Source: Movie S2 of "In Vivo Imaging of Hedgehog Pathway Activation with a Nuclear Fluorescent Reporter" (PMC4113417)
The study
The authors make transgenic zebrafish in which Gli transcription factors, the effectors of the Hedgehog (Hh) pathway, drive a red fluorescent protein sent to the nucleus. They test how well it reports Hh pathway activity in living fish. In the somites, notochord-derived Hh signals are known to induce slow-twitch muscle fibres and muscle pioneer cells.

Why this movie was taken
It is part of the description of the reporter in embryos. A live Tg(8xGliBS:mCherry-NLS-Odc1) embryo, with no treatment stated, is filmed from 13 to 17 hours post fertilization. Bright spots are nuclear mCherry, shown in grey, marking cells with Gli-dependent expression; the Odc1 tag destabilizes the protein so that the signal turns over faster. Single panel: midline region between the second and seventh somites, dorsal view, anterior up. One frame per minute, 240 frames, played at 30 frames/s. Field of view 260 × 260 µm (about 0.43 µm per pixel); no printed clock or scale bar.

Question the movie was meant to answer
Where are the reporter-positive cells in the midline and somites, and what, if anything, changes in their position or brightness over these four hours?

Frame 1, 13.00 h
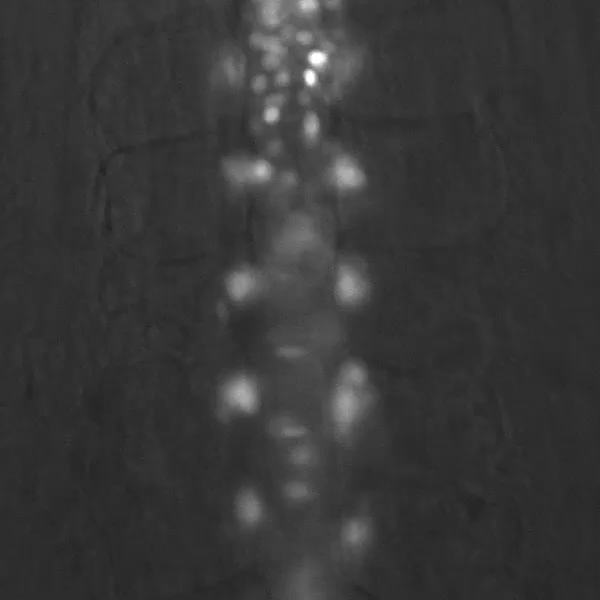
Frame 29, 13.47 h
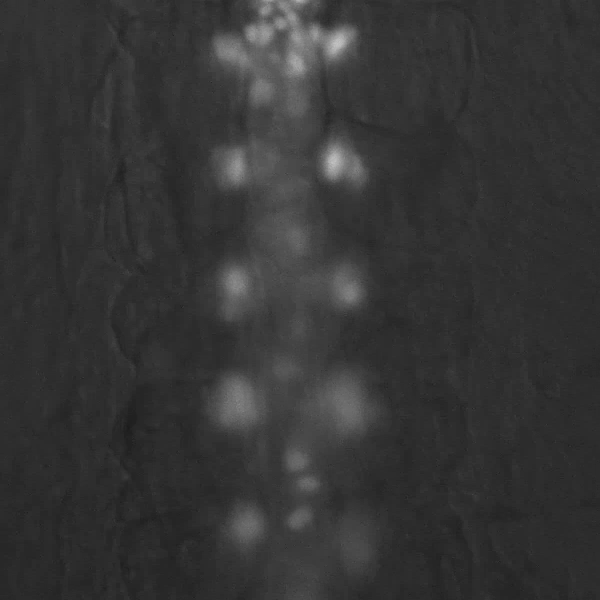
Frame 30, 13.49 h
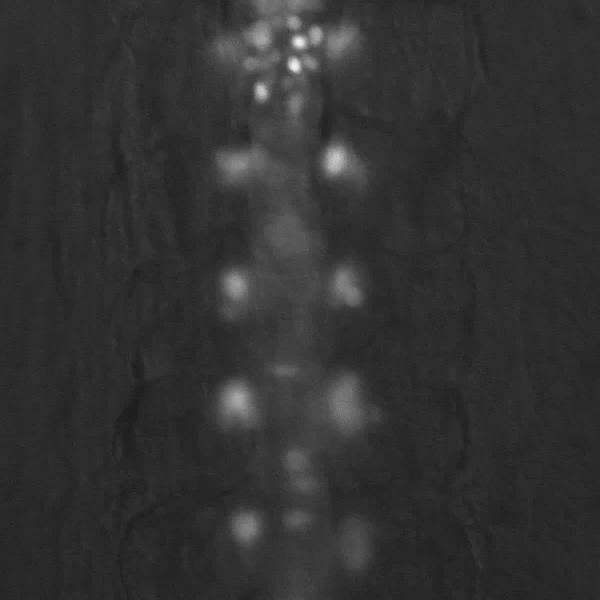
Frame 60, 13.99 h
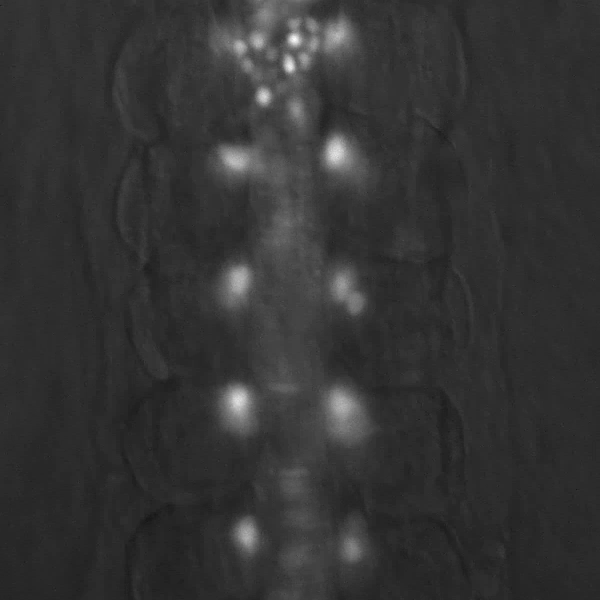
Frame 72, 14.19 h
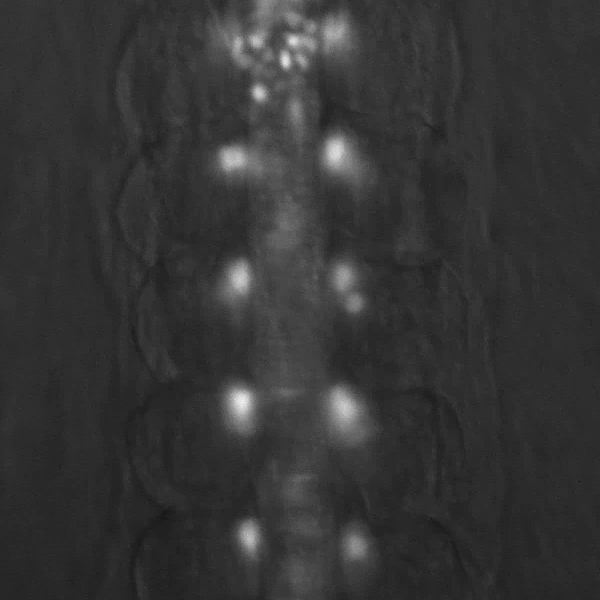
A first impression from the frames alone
A probable notochord nucleus slides past a whole muscle group, from ahead of it to behind it. At 13.00 h the thin bar lies about 17 µm ahead of the left posterior mid-trunk group. It is level with that group near 14.87 h and about 9 µm behind it by 15.5-15.6 h. The net slip is therefore about 25 µm, roughly half a somite, in about 2.6 h. It can be compared in sharp frames at 13.00, 13.49, 13.67 and 14.87 h, so refocusing alone does not explain the movement. Inference: if notochord cells differ in ligand output, an adaxial cluster does not keep a fixed source cell. Sliding may average the Hh input over several source cells. Notochord displacement relative to somites is known in older embryos. The signalling consequence is speculative.

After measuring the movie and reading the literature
Midline rod slides backwards past neighbouring muscle cells
In one live zebrafish embryo, a nucleus in the central rod (probably the notochord) drifts about half a body segment tailward past the Hedgehog-responding muscle precursors beside it, a kind of tissue sliding already described, while the suggested effect on signalling is untested.

What cannot be tested comes first. The film has no notochord marker and no measure of Hedgehog output from single source cells, so the tissue's identity and any signalling consequence remain inference.

The movement itself is real. Between 13.0 and about 15.6 h a thin midline bar goes from 19-22 µm in front of the third tracked muscle-precursor pair to about 9 µm behind it, a slip of 27-32 µm, half the 48-60 µm spacing between pairs. The first reader's 25 µm was slightly low. It is one bar in one embryo; three weaker bars also outrun their neighbours, making 4 of 4 in frames 1-72.

The film was refocused several times, but slip builds up inside 5 of 5 constant-focus stretches, and the bar jumps by at most 1.8 µm at a reset. The bar is nearly invisible in frames 73-112, so joining its two halves is an inference. The tissue result does not depend on it: midline texture outran the groups in 38 of 40 middle and 36 of 40 posterior patches, but only 23 of 35 in the anterior field, where round nuclei are mostly in focus.

A second reference was added. Against the medial somite edge the bar moves back by about 28-34 µm, while the groups move back only 4-10 µm. So the groups did not slide forward; they trail weakly behind the midline. The edge tracks are noisy mid-movie.

Movie S1 agrees in part: 33 of 41 middle and 31 of 39 posterior patches are positive, with wide scatter, and the effect is absent in frames 119-149.

Thin transverse bars and a later striped midline suggest stacked notochord cells. Floor plate or hypochord is not excluded.

The source paper uses this movie for slow-muscle migration, and none of its four figures plots this motion. The kind of motion is known. PMC11845790 cites posterior movement of notochord and adaxial cells relative to newly formed somites, and PMC8327291 shows a later, vacuolation-linked shift. The likeliest direct precedent could not be opened. What remains is a measured notochord-against-adaxial slip at an early trunk stage.

The averaging idea has no support here. An adaxial fate-mapping paper says the ligands are not restricted along the axis and finds no sign of axial asymmetry in target genes. Joint photoconversion of notochord and adaxial cells at 13 h is still the decisive test.

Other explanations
1. Refocus parallax or embryo pitch (about 4%). For: focus was reset repeatedly. Against: slip builds up inside 5 of 5 epochs; jumps at resets are at most 1.8 µm.
2. Different nuclei on the two sides of a faint stretch (about 10% for this one nucleus). For: near-invisibility in frames 73-112, faint near 136. Against: matching positions and speeds; midline patches in 73-112 slip in 8 of 8 (middle) and 8 of 8 (posterior), so tissue sliding stands either way.
3. Adaxial nuclei moving forward in their somite (now about 3%). Against: relative to the somite edge they moved 4-10 µm back, while the bar moved about 28-34 µm back. For: edge tracks are noisy mid-movie.
4. Floor plate or hypochord rather than notochord (about 15%). For: no marker; bars look rounder when focus drifts. Against: thin transverse shape, later stripes.

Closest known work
Nearest opened: PMC11845790 (passages). It cites 'posterior movement of the notochord and adaxial cells relative to newly formed somites' (Tlili 2019; Yin & Saunders 2019) and itself reports notochord moving posteriorly relative to posterior PSM in the tailbud. Same: direction, tissues, and even the small backward shift of adaxial groups seen here. Differs: here the notochord also outruns the adaxial groups in formed trunk somites.
PMC8327291 (passages): photolabels at 28 somites; notochord shifts posteriorly against somite and neural tube, attributed to vacuolation. Differs: later stage; the present film is taken to precede vacuolation (established knowledge).
PMC6925982 (Tlili): tried, not in the open collection; the likeliest direct precedent. Yin & Saunders bioRxiv: unread.
PMC3486873 (passages): Hh ligands not restricted along the AP axis, no AP asymmetry of target genes; weakens the averaging idea. PMC5831764 (passages): moving Shh sources in the neural tube, a different process.
Left as new: only the measured notochord-against-adaxial slip at 13-15.6 hpf.

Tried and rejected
Single-lag flow on lateral somite texture: low correlations. Lateral somite-edge kymographs: oblique edges mislead; replaced by medial edge tracks, which still scatter mid-movie. Whole-pixel patch slips were coarse (3.25 µm/h steps in S2) and left out the first 29 frames; repeated with sub-pixel fits over all epochs. In frames 1-29 the middle patches disagree (-27.4, 14.1, 0.9, 4.3) while the posterior ones are 4 of 4 positive. B4 and B1 late tracks jump or hit the frame edge; discarded there. Ten searches found no paper measuring notochord-adaxial slip at this stage; weak evidence, since the best candidate is unread.

